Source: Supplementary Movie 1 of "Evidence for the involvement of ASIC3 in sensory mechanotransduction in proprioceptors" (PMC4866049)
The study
The authors culture dorsal root ganglion neurons from adult mice and ask whether the ion channel ASIC3 takes part in sensing mechanical force in parvalbumin-positive (Pv+) neurons, which include proprioceptors.

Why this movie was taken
It shows the stretching method. A GFP-positive, Pv+ neuron (exact genotype not stated) grows on soft, fibronectin-coated PDMS. One pipette makes a whole-cell recording from the soma; a second, blunt pipette indents the PDMS 15 µm from the distal neurite, without touching it. Right: greyscale camera view; GFP is not shown. Left: recording software, with membrane voltage (mV) above and a current trace (pA) below. The lower trace is probably the indentation pipette's leak current, used to detect contact with the PDMS, though its axis reads 'Imemb'. The trace time axis is probably in seconds. A later part is labelled 'Slow motion 2x'. No scale bar or running clock is visible in the frames supplied.

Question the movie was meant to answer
When the substrate beside a neurite is indented, what happens to the neurite, the soma and the membrane voltage?

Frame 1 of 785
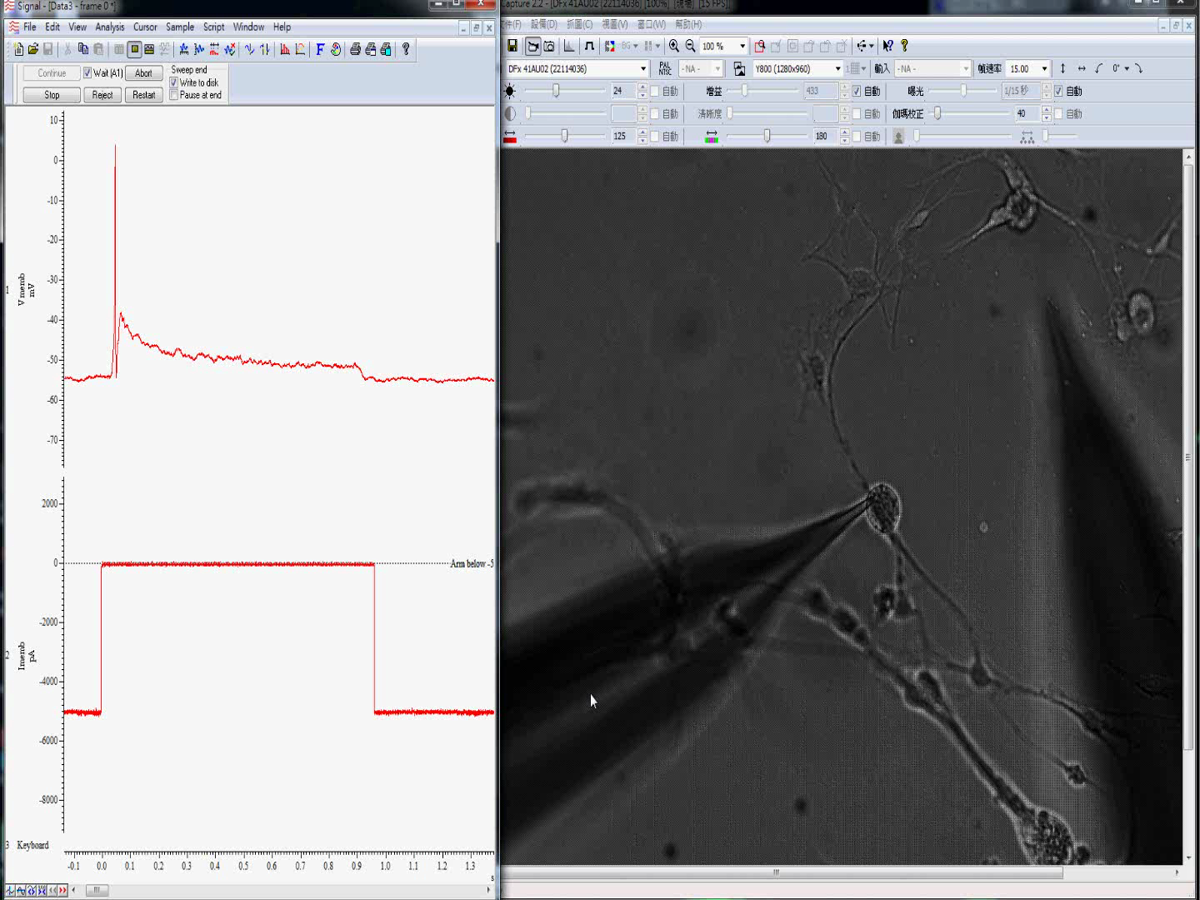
The system is a Pv+ sensory neuron from an adult mouse dorsal root ganglion, probably a proprioceptor. In the body, such a neuron's peripheral ending turns muscle stretch into a receptor potential, and spikes follow if that reaches threshold. Here the regrown neurites stand in for the ending: fibronectin, which neurons can bind through integrins, couples them to soft PDMS, so denting the substrate should pull on a neurite without touching it. The experiment asks whether that pull opens mechanically gated channels, with ASIC3 as the candidate.

The neuron appears intact and at mechanical rest. Its oval, granular soma is held at the recording pipette's tip, and slender neurites leave it. The longer one runs under the shaft of the dark, out-of-focus indenting pipette, but that pipette's tip lies nearer the network of cells and fine processes that the curved, far-side neurite joins. Other cells and thicker processes lie nearby, so contrast alone cannot assign every branch to this neuron.

The displayed sweep already contains a response, probably from an earlier trial. From about −54 mV, the membrane fires one spike to about +4 mV, roughly 50 ms after the lower trace steps from −5,000 pA to near zero, as expected if contact blocks the pipette's leak. A depolarization then decays from about −38 mV and falls back to baseline at 0.90 to 0.93 s, just before the step ends at 0.96 s. The single spike suggests adaptation, but not which channel carries the current.

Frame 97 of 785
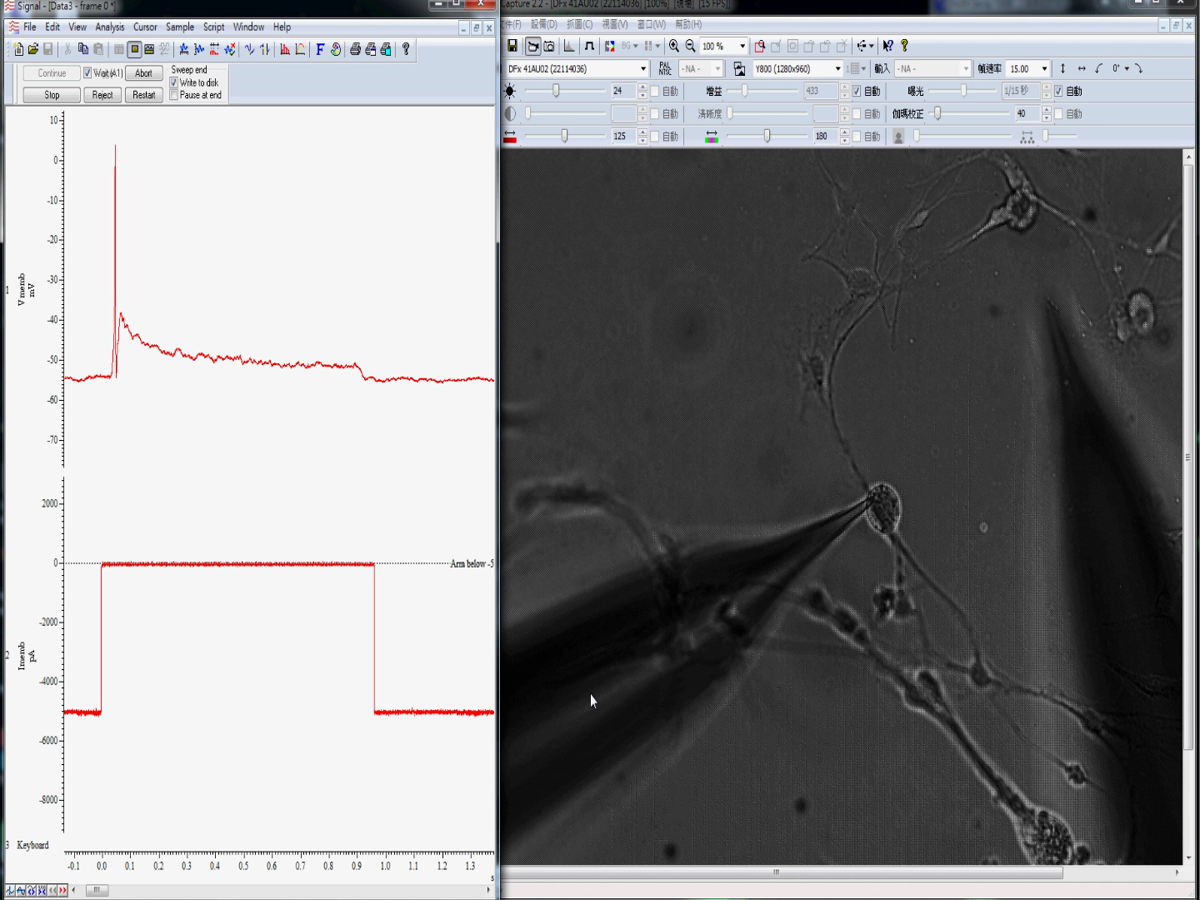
The neuron stays at mechanical rest. Its soma and both neurites leaving it keep their positions while the indenting pipette remains out of focus beside them, so there is no visible sign that the PDMS has been dented or the neurites pulled. With no added membrane tension, any stretch-gated channels would be expected to stay mostly closed.

The membrane-voltage sweep is also unchanged. Its spike and decaying depolarization persist without any matching substrate movement, which supports the earlier reading that this is a stored response. Meanwhile the software's label alternates between "Wait (A1)" and "Trigger", twice over, with no new sweep drawn, as if it is waiting for its next trigger. The display therefore gives no live voltage, and spontaneous activity in this interval cannot be ruled out. What the interval does offer is a mechanical baseline: the soma and neurites do not drift measurably, so a later sudden displacement could not be put down to slow growth or to drift of the dish or recording pipette.

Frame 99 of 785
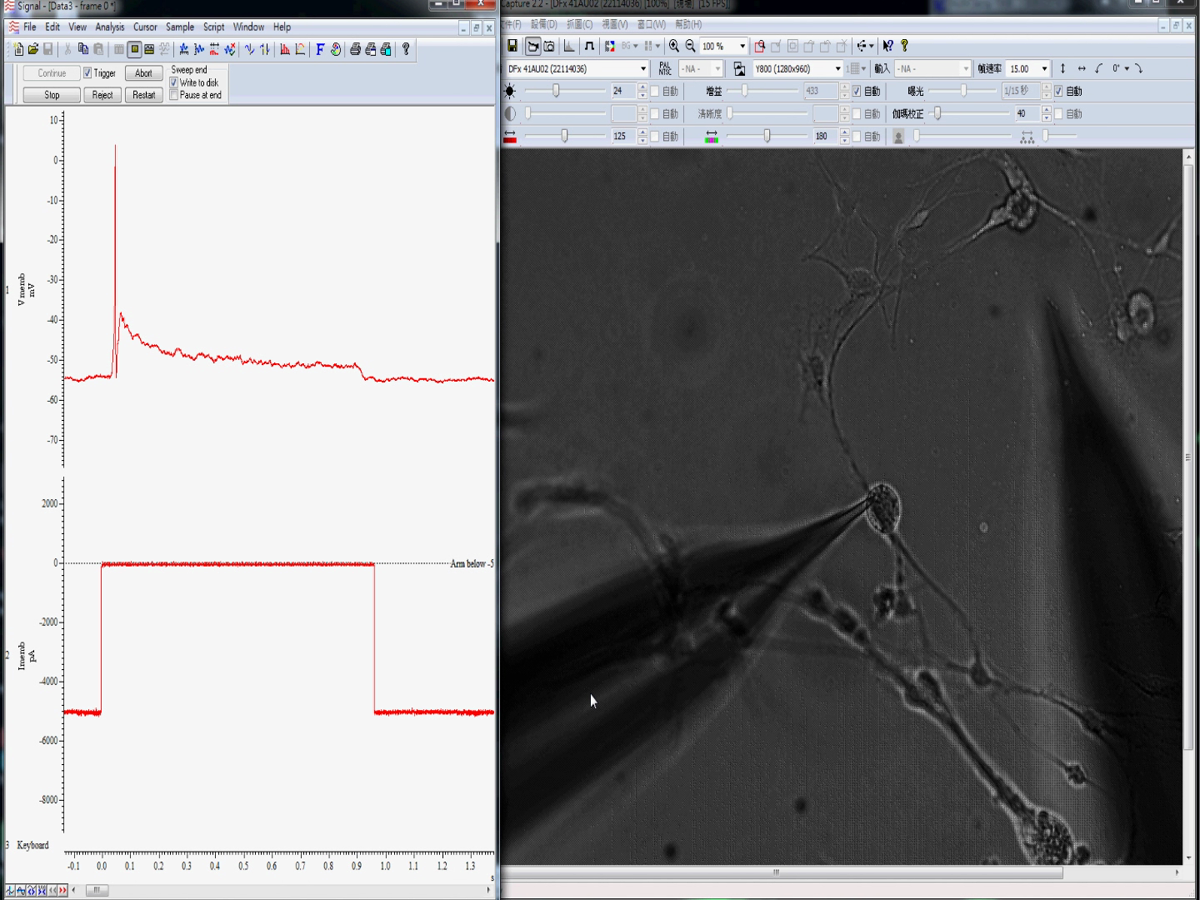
The neuron remains at mechanical rest: its soma, the neurites leaving it and the bend in the longer neurite all hold their positions, and the indenting pipette beside them has not visibly moved. The PDMS therefore shows no deformation that could pass tension through the adhesions into the neurite.

The recording software's label changes from "Wait (A1)" to "Trigger", but the voltage and current traces are identical to before. The label had already made this change twice while the same stored sweep stayed on screen, so it probably just alternates while the software waits. It is not evidence that the neuron has been stimulated or that a sweep has begun. The "Arm below" level marked on the current trace suggests that a threshold on this signal starts each sweep, so time zero probably marks pipette contact rather than the neuron's own activity. The stored spike's roughly 50 ms delay would then run from contact, not necessarily from when the neurite was first stretched.

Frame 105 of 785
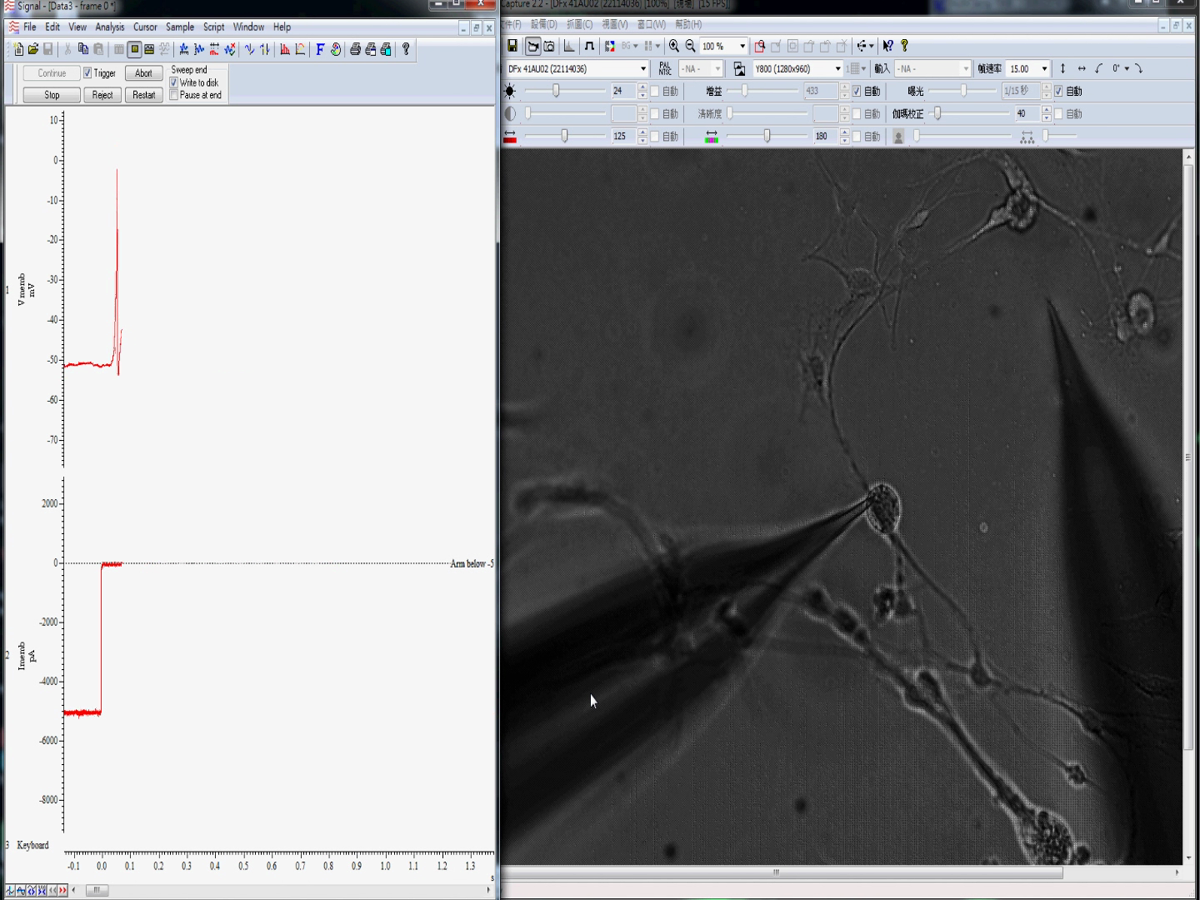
The neuron fires again as the indenting pipette comes down, in a fresh trial that confirms the earlier sweep was stored. From a resting level near −51 mV, about 3 mV more depolarized than before, its membrane curves upward before a steep spike to about −2 mV, roughly 55 ms after the lower trace steps to near zero. That foot probably reflects a receptor potential reaching threshold for voltage-gated sodium channels. After the spike, the membrane dips to about −53 mV, then climbs back to about −42 mV where the sweep currently ends, so inward current probably outlasts the spike. Similar latency in both trials argues against a chance spontaneous spike, but does not identify ASIC3.

The pipette's edge sharpens as it nears the focal plane, consistent with contact. The soma and in-focus neurites show no clear displacement, so any pull is either confined to the obscured distal neurite, too small to resolve, or not yet shown by the camera.

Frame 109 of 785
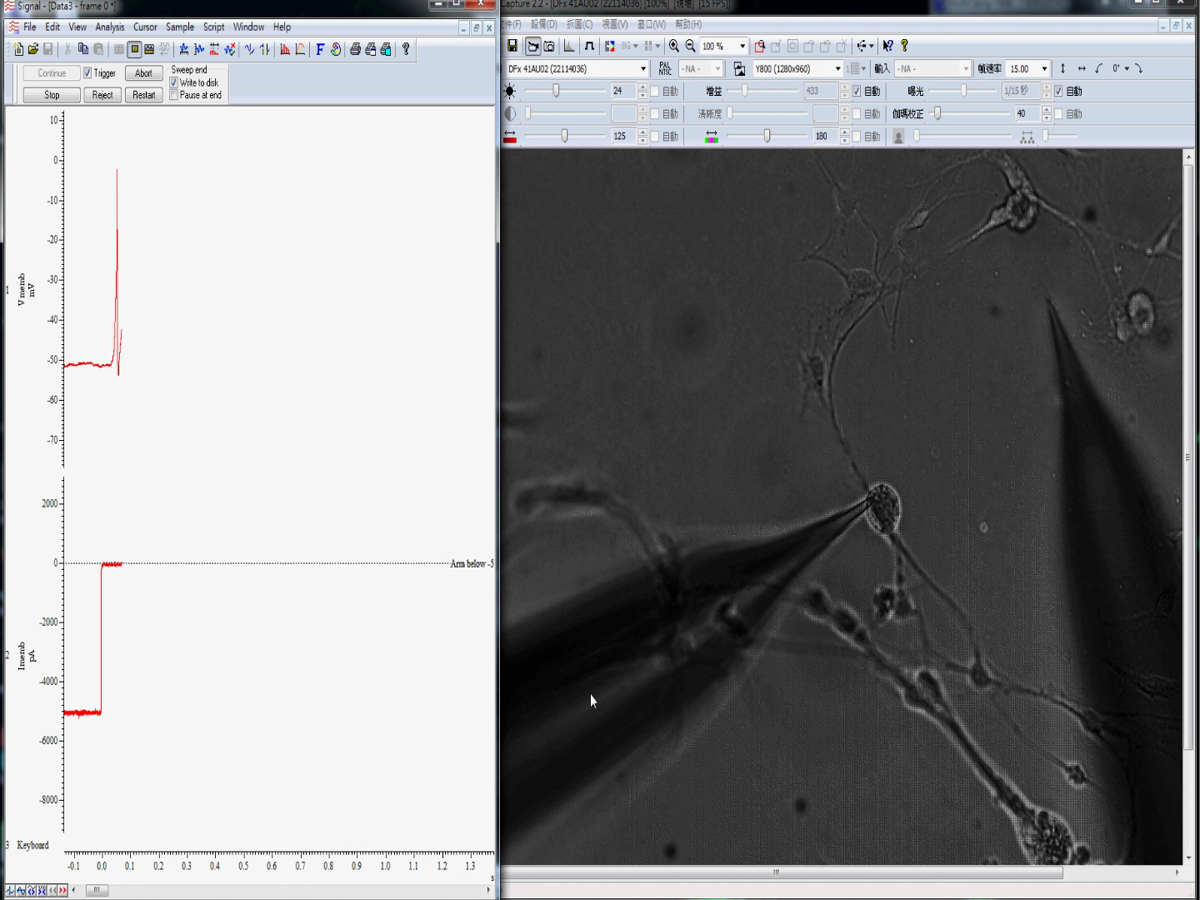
The neuron shows no new response here. Its voltage sweep still ends on the climb to about −42 mV after the spike, and the lower trace has not lengthened either, so the software has probably not redrawn the screen. The flat interval is therefore a gap in the display. It does not show that the membrane is holding at −42 mV, and whether the depolarization grows, decays or triggers a second spike cannot yet be judged.

The camera view shows no movement of the soma, the branch point of its longer neurite, the neighbouring thick process or the indenting pipette, but it appears to be the same captured image repeated. Its stillness therefore says nothing about whether the PDMS is being dented meanwhile, or how far any strain spreads. What can be said is that when the spike was first displayed, no displacement of the neuron was visible. Camera lag could hide early movement, so an origin for the spike in the distal neurite is plausible but unproven.

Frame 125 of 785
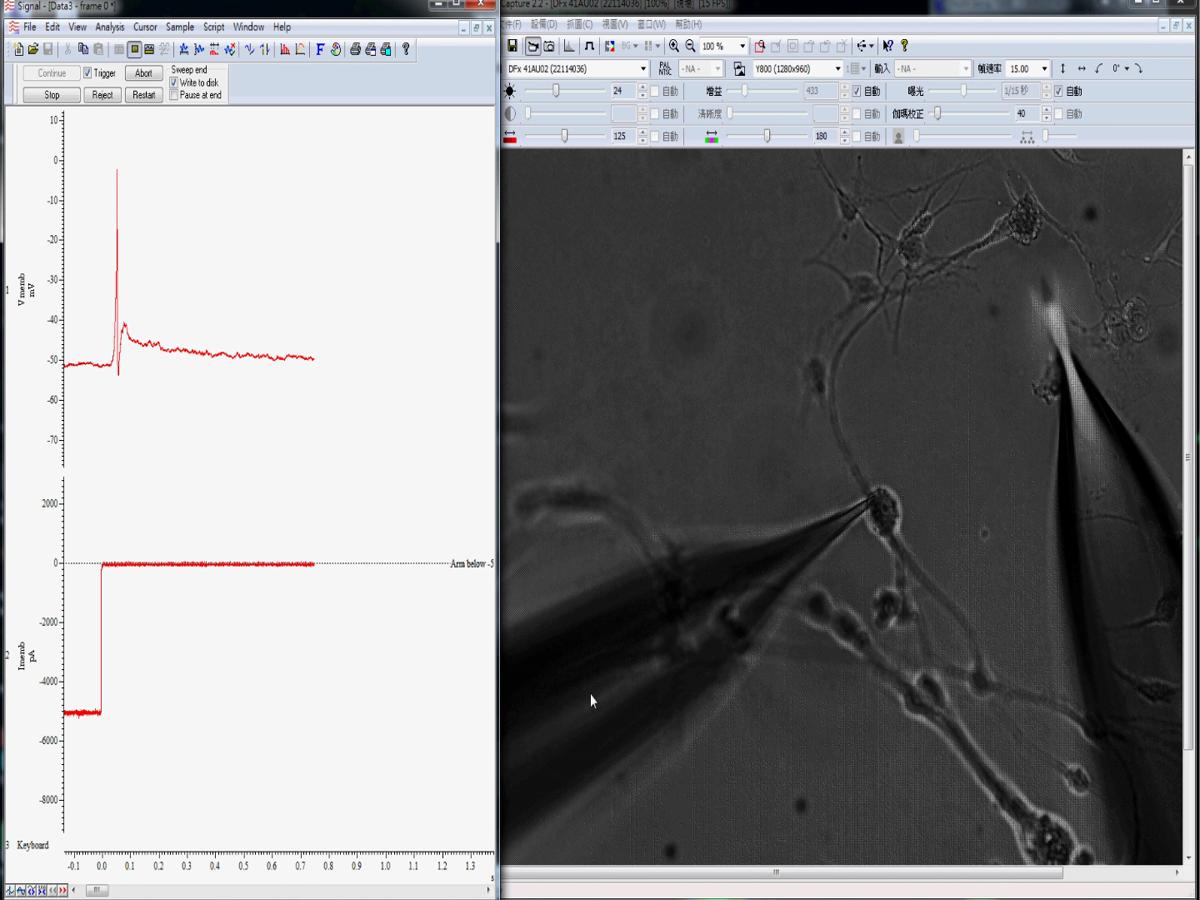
The neuron's response adapts even though the pipette stays in contact: the lower trace remains near zero while the voltage falls. After the spike, the membrane rebounds to about −41 mV, falls quickly to about −46 mV, then creeps down to about −49.5 mV by 0.75 s, still just above its −51 mV rest, without a second spike. Declining mechanically gated current could explain this, through channel inactivation or relaxation of the adhesions and PDMS, while potassium current probably aids repolarization.

The PDMS now carries strain around the pipette. The nearest cells converge on the tip, the one joined to the curved neurite's network by about a quarter of a soma length, and these cells and their fine processes change contrast and become more distinct. A spot on bare PDMS reverses contrast and the soma's own neurites blur, as if the surface has sunk through the focal plane. Apart from this convergence, structures all across the field shift together by about a tenth of a soma length, even on the far side of the recording pipette, so the whole dish or layer probably moved too. The soma, held by the recording pipette, moves only about half as far; its attachments may therefore be sheared as well as its distal neurite pulled. ASIC3's contribution remains untested here.

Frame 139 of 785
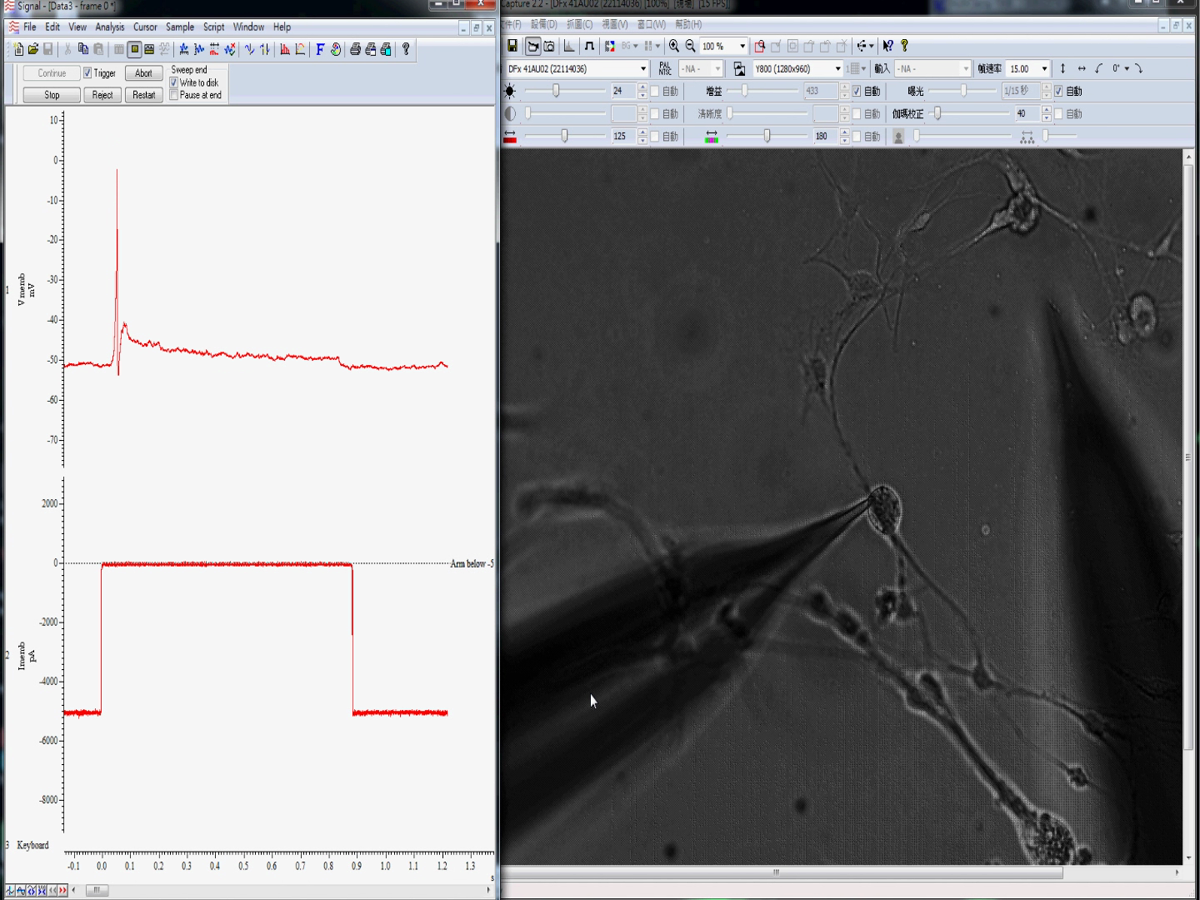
The neuron is unloaded and returns to rest. As the pipette lifts, the cells drawn toward the tip move back, the soma and its neurites return to focus, and the fine processes near the tip regain their fainter resting contrast. The local dent in the PDMS has therefore recoiled, with no visible detachment or breakage. The culture does not quite regain its starting position: every attached structure, including a spot on bare PDMS, ends about 6% of a soma length away in the same direction, while the soma moves less than half as far. So uniform an offset points to a small slip of the dish, probably resisted at the soma by the recording pipette, more than to strain retained in the neurites.

The residual depolarization, about −49.5 mV, drops abruptly to about −52 mV near 0.83 to 0.87 s, then settles around −51 to −52 mV with a slight late bump and no off-response spike. The lower trace returns to −5,000 pA only at about 0.88 s. The voltage thus falls before contact is lost, as expected if neurite tension eases while the tip is still leaving the surface. The sharp drop suggests that adaptation was incomplete, and that a small stretch-dependent current probably persisted throughout indentation. Channels closing would explain the drop, but their identity remains untested here.

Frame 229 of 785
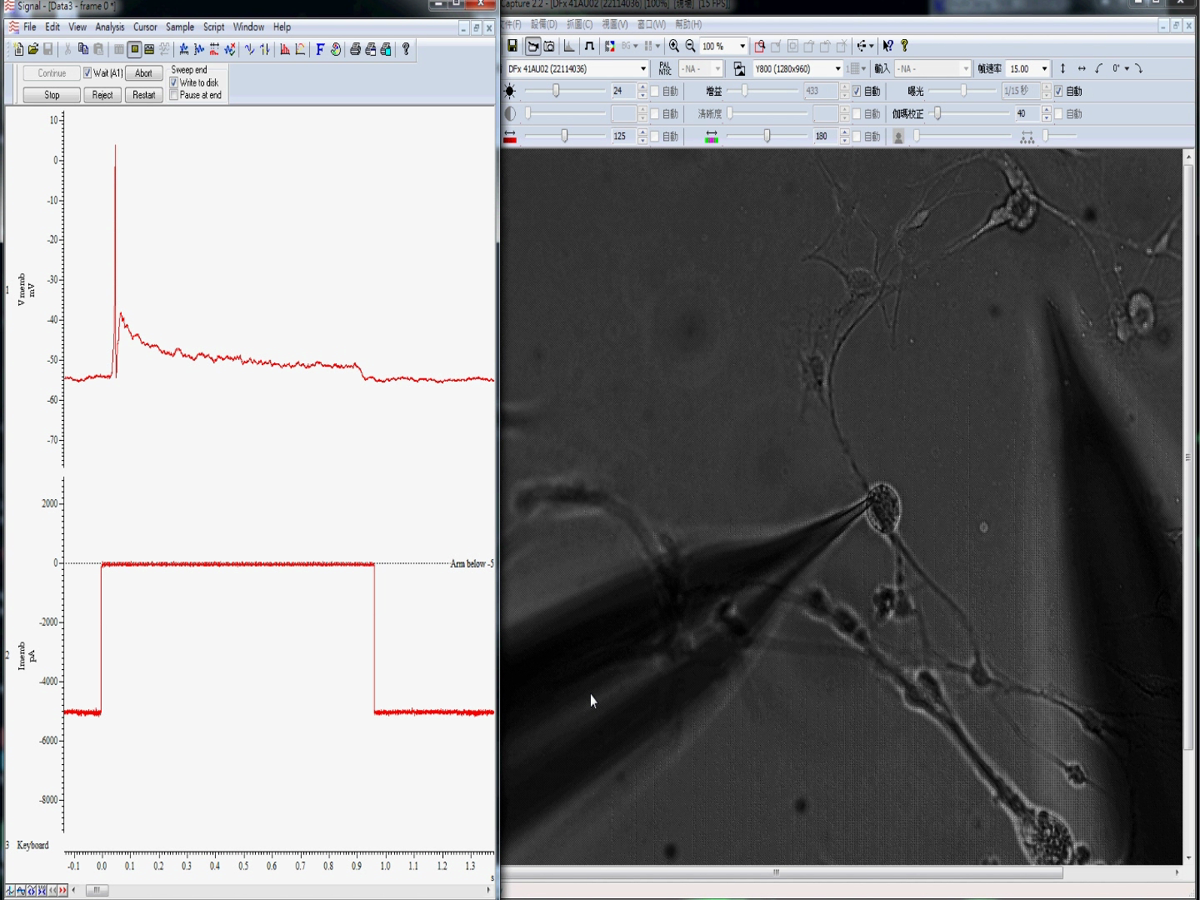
The neuron stays at rest after the indentation: its membrane holds near −51 to −52 mV to the end of the 1.4 s sweep with no afterdischarge, and the soma and neurites keep their recovered positions in images taken up to about two seconds after contact is lost.

The display then cuts to a sweep that is not a new response. Its −54 mV baseline, spike to about +4 mV and decay from about −38 mV match the stored trial from the movie's opening, the software again reads "Wait (A1)", and the culture jumps back to its exact position before loading. The movie has therefore cut back to replay the same indentation, perhaps as the slow-motion part.

The two trials can still be compared. The stored depolarization starts falling near 0.90 s and contact is lost at 0.96 s, the same order as in the later trial. Depolarization outlasting the spike and ending as the tip withdraws, at different times in each trial, strengthens the case for a stretch-dependent current. The later trial's smaller spike and rebound could reflect its more depolarized rest, through greater sodium-channel inactivation, or weaker indentation.

